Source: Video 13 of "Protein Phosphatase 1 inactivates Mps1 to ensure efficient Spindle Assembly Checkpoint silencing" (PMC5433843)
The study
The authors use cultured Drosophila S2 cells and in vitro assays to test whether and how the phosphatase PP1 acts on Mps1, a kinase of the spindle assembly checkpoint, at kinetochores and in the cytosol.

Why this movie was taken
It is one of a set (Videos 10-13) comparing Mps1 versions in S2 cells depleted of CENP-C, a treatment used to obtain cells without kinetochores. Here the cells express EGFP-Mps1 K231A/F234A/T490A (green), under the Mps1 regulatory region, and mCherry-α-Tubulin (red, microtubules). K231A/F234A alters a PP1-docking motif; T490A makes the activating T-loop autophosphorylation site unphosphorylatable. Single panel, spinning disk confocal; each frame is a maximum intensity projection, one every 4 min. The printed clock runs from -8 to 32 min, with 0 at nuclear envelope breakdown. Frames are repeated in the file (41 frames, about 11 distinct). No scale is given for the movie.

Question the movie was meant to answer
In a CENP-C-depleted cell expressing this Mps1 version, how does mitosis proceed, and how long after nuclear envelope breakdown does anaphase begin?

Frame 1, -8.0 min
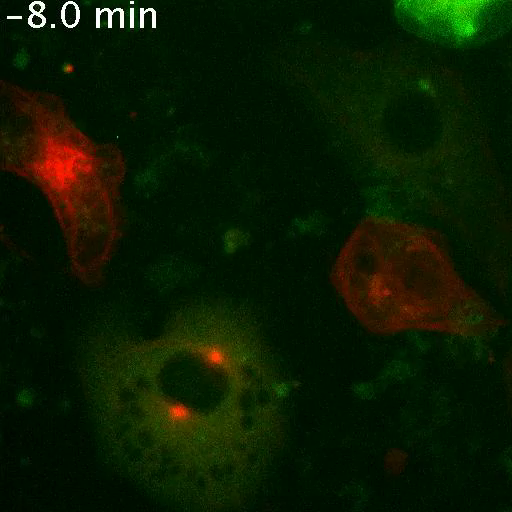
The subject is the S2 cell with two centrosomes, which is in late prophase. Its centrosomes have already separated to opposite sides of the nucleus, and each gathers a bright focus of mCherry-α-tubulin, the two future spindle poles. The nuclear envelope still works as a barrier: the nucleus is a dark oval that excludes both tubulin and EGFP-Mps1, leaving the kinase diffuse in the cytoplasm. The printed clock places envelope breakdown 8 min ahead. The neighbours show no spindle and serve only as context.

Normally, unattached kinetochores concentrate Mps1, which activates itself by T-loop autophosphorylation and promotes Mad1-Mad2 recruitment. The resulting checkpoint complex restrains APC/C-Cdc20, preserving cyclin B and securin until chromosomes attach. CENP-C depletion is meant to remove that platform, so any remaining delay would have to come from signalling elsewhere, such as the cytosol. Weakening PP1 docking might leave Mps1 over-phosphorylated and active there; T490A tests whether such an effect needs the T-loop phosphate. If it does, anaphase should come soon after breakdown; if not, the cell should linger.

Chromosomes and kinetochores are unlabelled, so this frame cannot confirm depletion, and EGFP reports where Mps1 is, not its activity.

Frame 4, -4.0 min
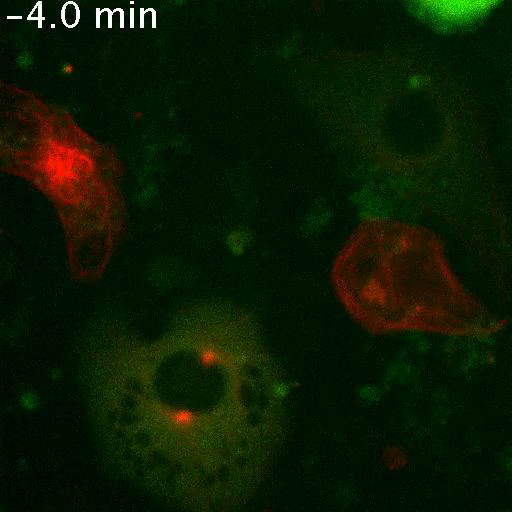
The cell is still in prophase, with the nuclear envelope intact as a barrier: the nucleus continues to exclude both tubulin and EGFP-Mps1, and the kinase stays diffuse in the cytoplasm with no visible build-up at the centrosomes or nuclear rim. The centrosomes keep the same spacing across the nucleus and their axis turns only slightly. This fits poles already separated and held close to the envelope, probably by dynein, as in other cells. The nucleus looks somewhat rounder, perhaps only because it has turned.

Spindle assembly has not begun, since microtubules remain outside the nucleus and cannot reach the chromosomes. Cdk1-cyclin B is probably rising toward the level that will breach the envelope. Because the clock for mitotic timing starts at that breach, these 4 min say nothing yet about whether this Mps1 version can delay anaphase.

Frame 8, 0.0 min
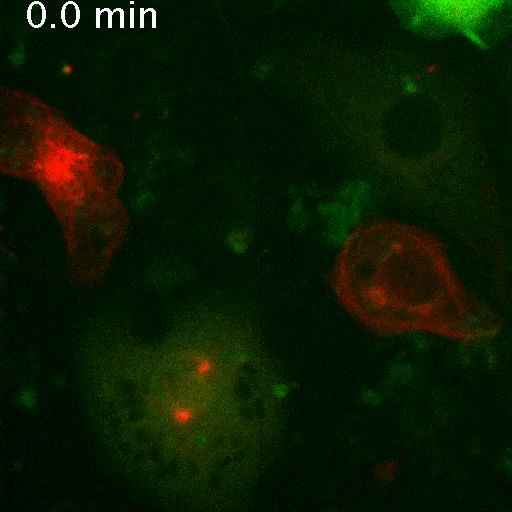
The nuclear envelope has lost its barrier function, so the cell has entered prometaphase: the dark nucleus has filled with both EGFP-Mps1 and mCherry-α-tubulin. Cdk1-driven disassembly of nuclear pores probably opened the way, and the breach falls somewhere within these 4 min. Mps1 and tubulin can now mix with the chromosomes, and the clock for mitotic timing starts.

Both proteins do more than equalise. EGFP-Mps1 is about one-third brighter in the former nuclear space than in the outer cytoplasm, and tubulin is raised there too. Greater cell thickness could add to this, but other work in S2 cells describes tubulin, Megator and Mad2 gathering in the nucleoplasm just after the envelope opens, perhaps held by remnant membranes [PMC6003134].

The centrosomes have moved about one-fifth closer together across the former nucleus, as expected if the nucleus no longer holds them apart, although a tilt of their axis would look similar in projection. Microtubules are probably starting to invade, but no organised spindle is visible yet.

EGFP-Mps1 shows no paired spots of the kind expected at unattached kinetochores. This fits effective CENP-C depletion, though very early recruitment could hide weak spots. Whether unanchored Mps1 T490A can sustain a checkpoint delay is still open.

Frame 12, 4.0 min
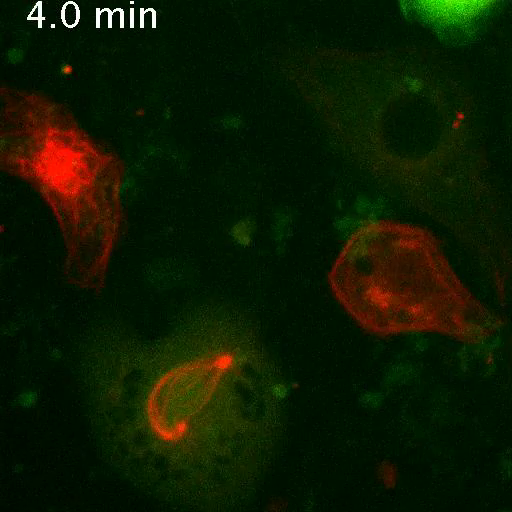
The cell has built a spindle within 4 min of envelope breakdown, and it is still in prometaphase. Thick mCherry-α-tubulin bundles now leave both poles and bow around the former nuclear region, with finer strands inside; tubulin reads about 30% brighter across the whole field here, so the spindle's shape is safer evidence than its apparent mass. The poles have moved apart by roughly half of their former spacing. The main bundle is longer than the direct distance between them and hooks sharply near one pole, so microtubules are probably growing and sliding faster than the poles can separate, and buckling. Lack of kinetochore attachments may contribute by removing the straight, tensed fibres that normally balance these forces. Remnant membranes, which surround S2 spindles as discontinuous layers [PMC6003134], could also guide the curve.

EGFP-Mps1 keeps the one-third enrichment it gained when the envelope opened. Spindle assembly has therefore not changed it, which favours retention in the former nuclear space over binding to the new bundles. It forms no discrete kinetochore-like spots, adding support for effective CENP-C depletion. Pole separation alone is not anaphase: with chromosomes unlabelled and bundles still continuous, nothing here shows that APC/C has been released.

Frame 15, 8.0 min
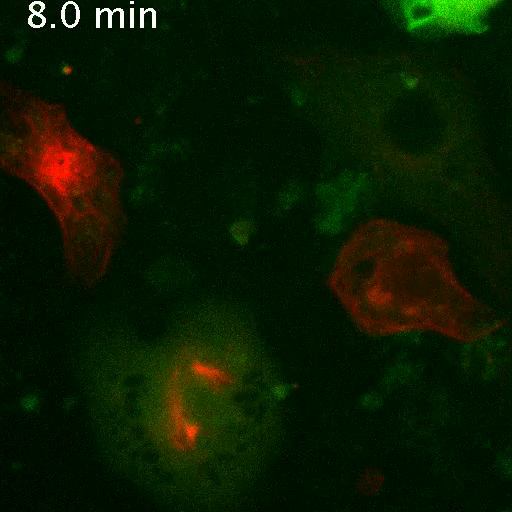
The cell is remodelling its spindle, and the bowed frame of 4 min has not matured into a stable bipolar array. The main bundle has resolved into two thick mCherry-α-tubulin masses, one associated with each pole, joined only by faint signal at the bend, and the fine inner strands have largely disappeared. Microtubules are probably being lost or drawn into short bundles, since no kinetochore fibres hold them in place. The true loss is smaller than it looks, because the whole field's tubulin signal was temporarily brighter at 4 min.

The poles appear about one-fifth closer together than at 4 min, so the spindle is not elongating as in anaphase B, unless it has tilted. Two separated half-spindles could mark an early anaphase transition, but prometaphase instability or partial collapse explains them equally well. A midzone, furrow or re-forming nuclei would settle this, and none is visible.

EGFP-Mps1 is still about one-fifth brighter in the spindle region than outside it, somewhat less than at 4 min, perhaps because its confining boundary is loosening. It also rises slightly at one pole, but it forms no kinetochore-like spots.

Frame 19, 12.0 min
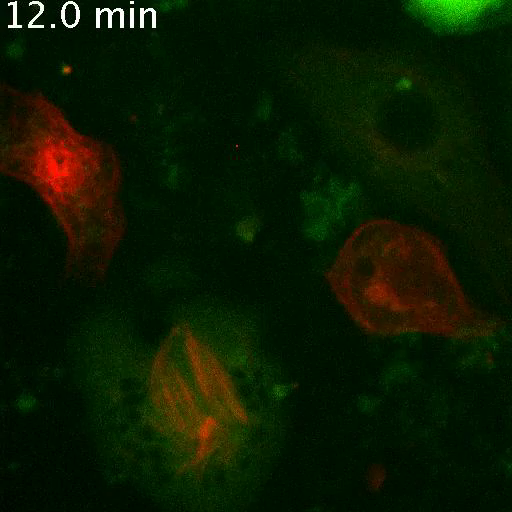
The cell has expanded its spindle abruptly, making anaphase B onset between 8 and 12 min a serious possibility. The compact mCherry-α-tubulin masses have given way to a fan of long, fairly straight bundles, and the array is now roughly one and a half times its 8 min length. Bundled, overlapping microtubules sliding apart, in flies probably driven by kinesin-5 (Klp61F), could produce this. Cyclin B loss normally switches on such elongation, and it would mean that APC/C is active and Mps1 T490A is not holding the cell.

A second change coincides with it: EGFP-Mps1 has nearly lost its enrichment in the spindle region, falling to within about a tenth of the outer cytoplasm. The compartment that held it has probably opened or spread out. That fits a cell moving out of early mitosis, but in S2 cells other proteins also leave this space after about 10 min without anaphase being required [PMC6003134].

The case is not closed. Bundles splay without a clear focus at one end, a short dense bundle sits among them, and there is no distinct midzone or furrow. A disordered prometaphase spindle regrowing, or one tilting into view, could look similar. EGFP-Mps1 still forms no kinetochore-like spots. A midzone or furrow next would support anaphase.

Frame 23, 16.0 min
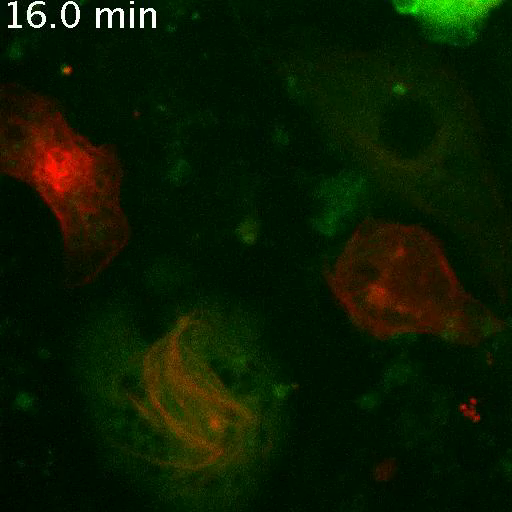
The cell keeps its microtubules in long bundles, but the spindle has bent instead of lengthening much further. The fairly straight fan of 12 min is now several curved mCherry-α-tubulin bundles that converge at one end and splay at the other, with nearly the same end-to-end distance. The converging end has reached the cortex, so growth or sliding probably continues against that resistance and the bundles buckle. The short dense bundle has shrunk to a compact focus, plausibly a centrosome, and some bundles run past it, so that pole is poorly gathered. Fine curved microtubules now sweep from that end into the cytoplasm. Such growth is common in anaphase, when Cdk1 activity falls.

The persistence of long bundles keeps anaphase onset between 8 and 12 min plausible, but the cell shows no furrow, compact midzone or clearly re-forming nuclei. A disordered prometaphase spindle therefore remains possible.

EGFP-Mps1 stays nearly even between spindle region and cytoplasm, with a weak rise at the compact focus and no kinetochore-like spots. The round vacuoles, which had stayed outside the spindle region, now press into its concave side, a further hint that this space is no longer well fenced off.

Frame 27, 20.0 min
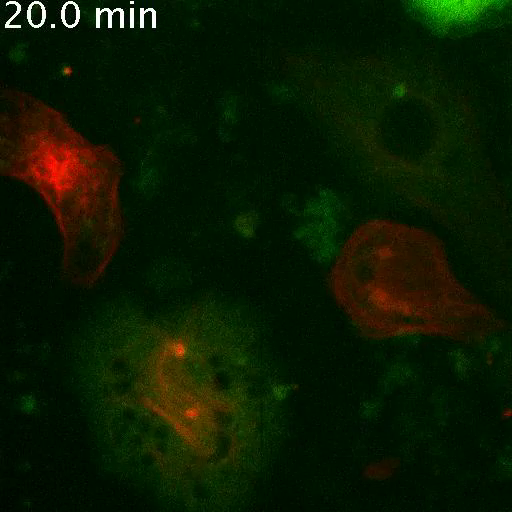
The cell has taken its long bundles apart or shortened them, and its two centrosomes now stand out as compact mCherry-α-tubulin foci. They sit much closer together than the ends of the 16 min array. One focus continues into a short curved bundle, while the thickest remaining bundle runs beside the other, so that pole still gathers its microtubules poorly. Tubulin haze between them probably includes released subunits and short microtubules.

This loss of length does not count against anaphase between 8 and 12 min. In a companion CENP-C-depleted cell with wild-type Mps1, the centrosomes also separated at anaphase and then came back together as telophase began. Bundle loss here fits either that sequence or an unstable prometaphase spindle, and no midzone or furrow decides between them.

Two features are new. EGFP-Mps1 gathers modestly around one centrosome, about a quarter above nearby cytoplasm, although tubulin was as bright at the poles at 4 min without such a rise; its role there is unknown. A crescent-shaped region excluding EGFP-Mps1 also lies beside the other centrosome. Unlike the round vacuoles it is irregular and about a third of the prophase nucleus in area, so it could be chromatin in a re-forming nucleus, though a chain of vacuoles is possible. No kinetochore-like spots appear.

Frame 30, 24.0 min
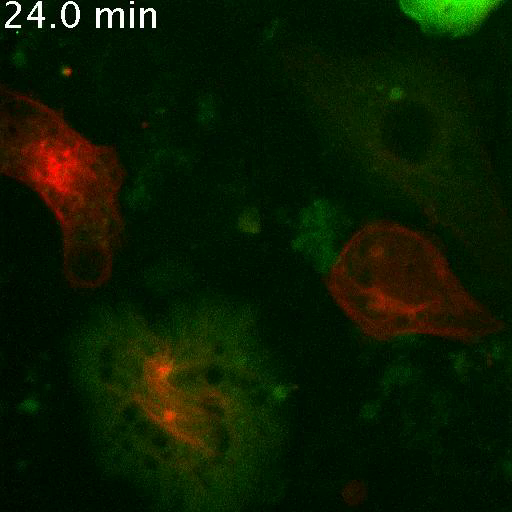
The cell is regathering microtubules around its centrosomes while the two poles draw closer, to roughly three-quarters of their 20 min spacing. A broad mCherry-α-tubulin mass now surrounds one focus, and the other has come to lie against the thick bundle that ran beside it, so this pole may be recapturing stray microtubules. The bundle still fans out well beyond it, leaving much of the array outside the space between the centrosomes. Minus-end motors such as Ncd or dynein could be pulling poles and bundles together, with no kinetochore fibres to brace them apart, though tilt could contribute.

As a sign of cell-cycle state, the approach of the poles leans toward mitotic exit. In a companion cell lacking CENP-C and the checkpoint protein BubR1, the two asters likewise swung together while their microtubules spread into the cytoplasm, and two Mps1-excluding nuclei formed beside them. Here too, fine microtubules reach outward, and the irregular region that excludes EGFP-Mps1 persists on one side of the centrosomes, edged by bundles. It remains a candidate nucleus, not a proven one, because vacuoles also exclude Mps1.

EGFP-Mps1 still gathers slightly around the centrosomes, with no kinetochore-like spots. No furrow or compact midzone is visible, so the time of anaphase onset is still inferred from the spindle alone.

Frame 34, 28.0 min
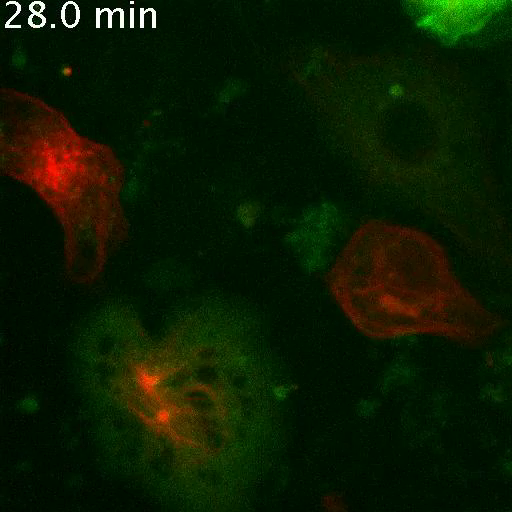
The cell continues to draw its two centrosomes together, to somewhat over half of their 20 min spacing, while microtubules spread from them into the cytoplasm. Curved mCherry-α-tubulin bundles arc around regions that exclude EGFP-Mps1. Several of these are small, round and very dark and are probably vacuoles. The irregular, elongated one next to the centrosomes has persisted for 8 min and moved with them, which suits a re-forming nucleus held near the poles, although its patchy outline could also be clustered vacuoles.

The cortex shows a wedge-like notch pointing toward one centrosome. It is not good evidence for a cleavage furrow: an indentation at the same site was present before envelope breakdown and reached at least as far inward at 12 min. It had become shallower at 20 min and is now deepening again, partly because the cytoplasm beside it has spread outward. Contraction by RhoA and actomyosin at a standing cleft is possible, but nothing here reports it, and the opposite side shows no ingression.

Converging poles, cytoplasmic microtubules and a candidate nucleus together fit mitotic exit better than persistent prometaphase. They would place anaphase before 28 min, with the 8–12 min elongation the best candidate. EGFP-Mps1 remains slightly raised at the centrosomes and forms no kinetochore-like spots.

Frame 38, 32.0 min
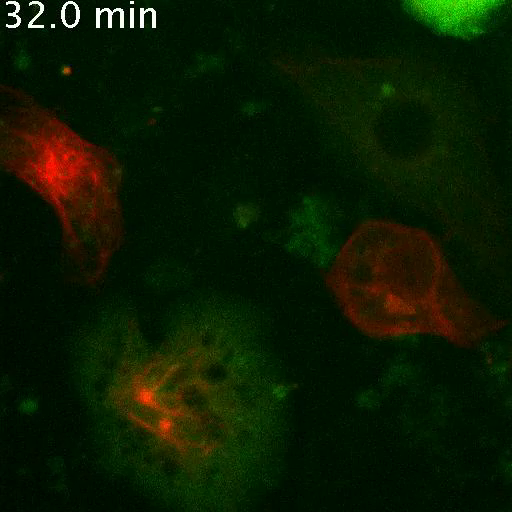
The cell is settling into an array that looks more like mitotic exit than a spindle. Each mCherry-α-tubulin focus is compact and rounded, so both are most likely centrosomes, and curved bundles fan from them into the cytoplasm instead of joining two opposed poles. The foci lie slightly closer together, at about half of their prophase spacing. A companion cell depleted of CENP-C and BubR1 ended in a similar arrangement, with its asters together beside re-formed nuclei.

The irregular region that excludes EGFP-Mps1 still lies beside the centrosomes, wrapped by bundles and about a third of the prophase nucleus in area. Its persistence for 12 min strengthens the case for a small re-forming nucleus, but it has not rounded up as nuclei do in the companion cells, so clustered vacuoles remain possible. The cortical notch persists with little change, as expected of a standing cleft.

Anaphase therefore probably began before 28 min, with the 8–12 min elongation the best candidate. Early exit would fit cytosolic Mps1 needing T490 phosphorylation to cause delay: the companion cell with the same altered PP1-docking motif but an intact T490 stayed in mitosis for about 2 h. Unlabelled chromosomes and single cells leave this unproven. EGFP-Mps1 has formed no kinetochore-like spots throughout.

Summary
Mps1 normally works at unattached kinetochores, activating itself and helping Mad1-Mad2 restrain APC/C. CENP-C depletion is meant to remove that platform, leaving only signalling elsewhere. The cell was in prophase at -8 and -4 min, its nucleus excluding EGFP-Mps1 and tubulin. By 0 min the envelope had opened, and EGFP-Mps1 in the former nuclear space was about one-third brighter than in the outer cytoplasm. By 4 min the cell had built a spindle with bowed bundles, probably because microtubules grew or slid without kinetochore fibres to brace them. This array reorganised at 8 min and became a fan about one and a half times as long by 12 min, the best candidate for anaphase B, just as the Mps1 enrichment nearly vanished. The bundles bent at 16 min and then dispersed. From 20 min the centrosomes converged to about half their prophase spacing, microtubules fanned into the cytoplasm, and an irregular Mps1-excluding body, possibly a re-forming nucleus, lay beside them. No compact midzone or convincing furrow appeared. EGFP-Mps1 never formed kinetochore-like spots, unlike in a companion cell with kinetochores, consistent with depletion.

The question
Partly. The cell assembles a spindle quickly, elongates it and then loses bipolar order without visibly dividing. Anaphase probably began 8–12 min after envelope breakdown, judging from the spindle; the 16–32 min frames fit exit but do not prove it. Companion CENP-C-depleted cells support this reading: their centrosomes also converge after anaphase, so convergence here does not argue against it. The cortical notch carries no weight, because it was present before envelope breakdown and reached at least as far inward at 12 min. With wild-type Mps1 the companion cell entered anaphase at about 24–28 min, and with the PP1-docking change alone it stayed in mitosis for about 2 h. Early exit here therefore suggests that the delay caused by weakened PP1 docking needs T490 phosphorylation. Unlabelled chromosomes, 4 min sampling and one cell per condition leave this open.

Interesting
1. Spindle bundles bow and hook at 4 min, exceeding the direct pole-to-pole distance. Sliding or growth may outrun pole separation, or remnant membrane may confine the spindle. The bowing is clear, its cause uncertain; the BubR1 co-depleted companion bows similarly. Test by depleting Klp61F, by laser-cutting bundles and by labelling the envelope.

2. EGFP-Mps1 is enriched in the former nuclear space by about one-third at 0 and 4 min, one-fifth at 8 min and less than a tenth from 12 to 16 min. Other proteins, including Mad2, gather there for about 10 min in fly cells [PMC6003134]. Retention could concentrate signalling without kinetochores. Confidence is moderate, since cell thickness and excluded organelles contribute. Test with single planes, inert GFP and photobleaching recovery.

3. Centrosomes approach each other from 20 to 32 min while many bundles lie outside the space between them, and EGFP-Mps1 is modestly raised at one or both. Exit may let inward forces win where no kinetochore fibres or strong midzone hold poles apart; tilt could contribute. Confidence is moderate. Track centrosomes in 3D with histone and nuclear-envelope markers, deplete Ncd or dynein, and follow cells longer to see whether they become binucleate or polyploid.

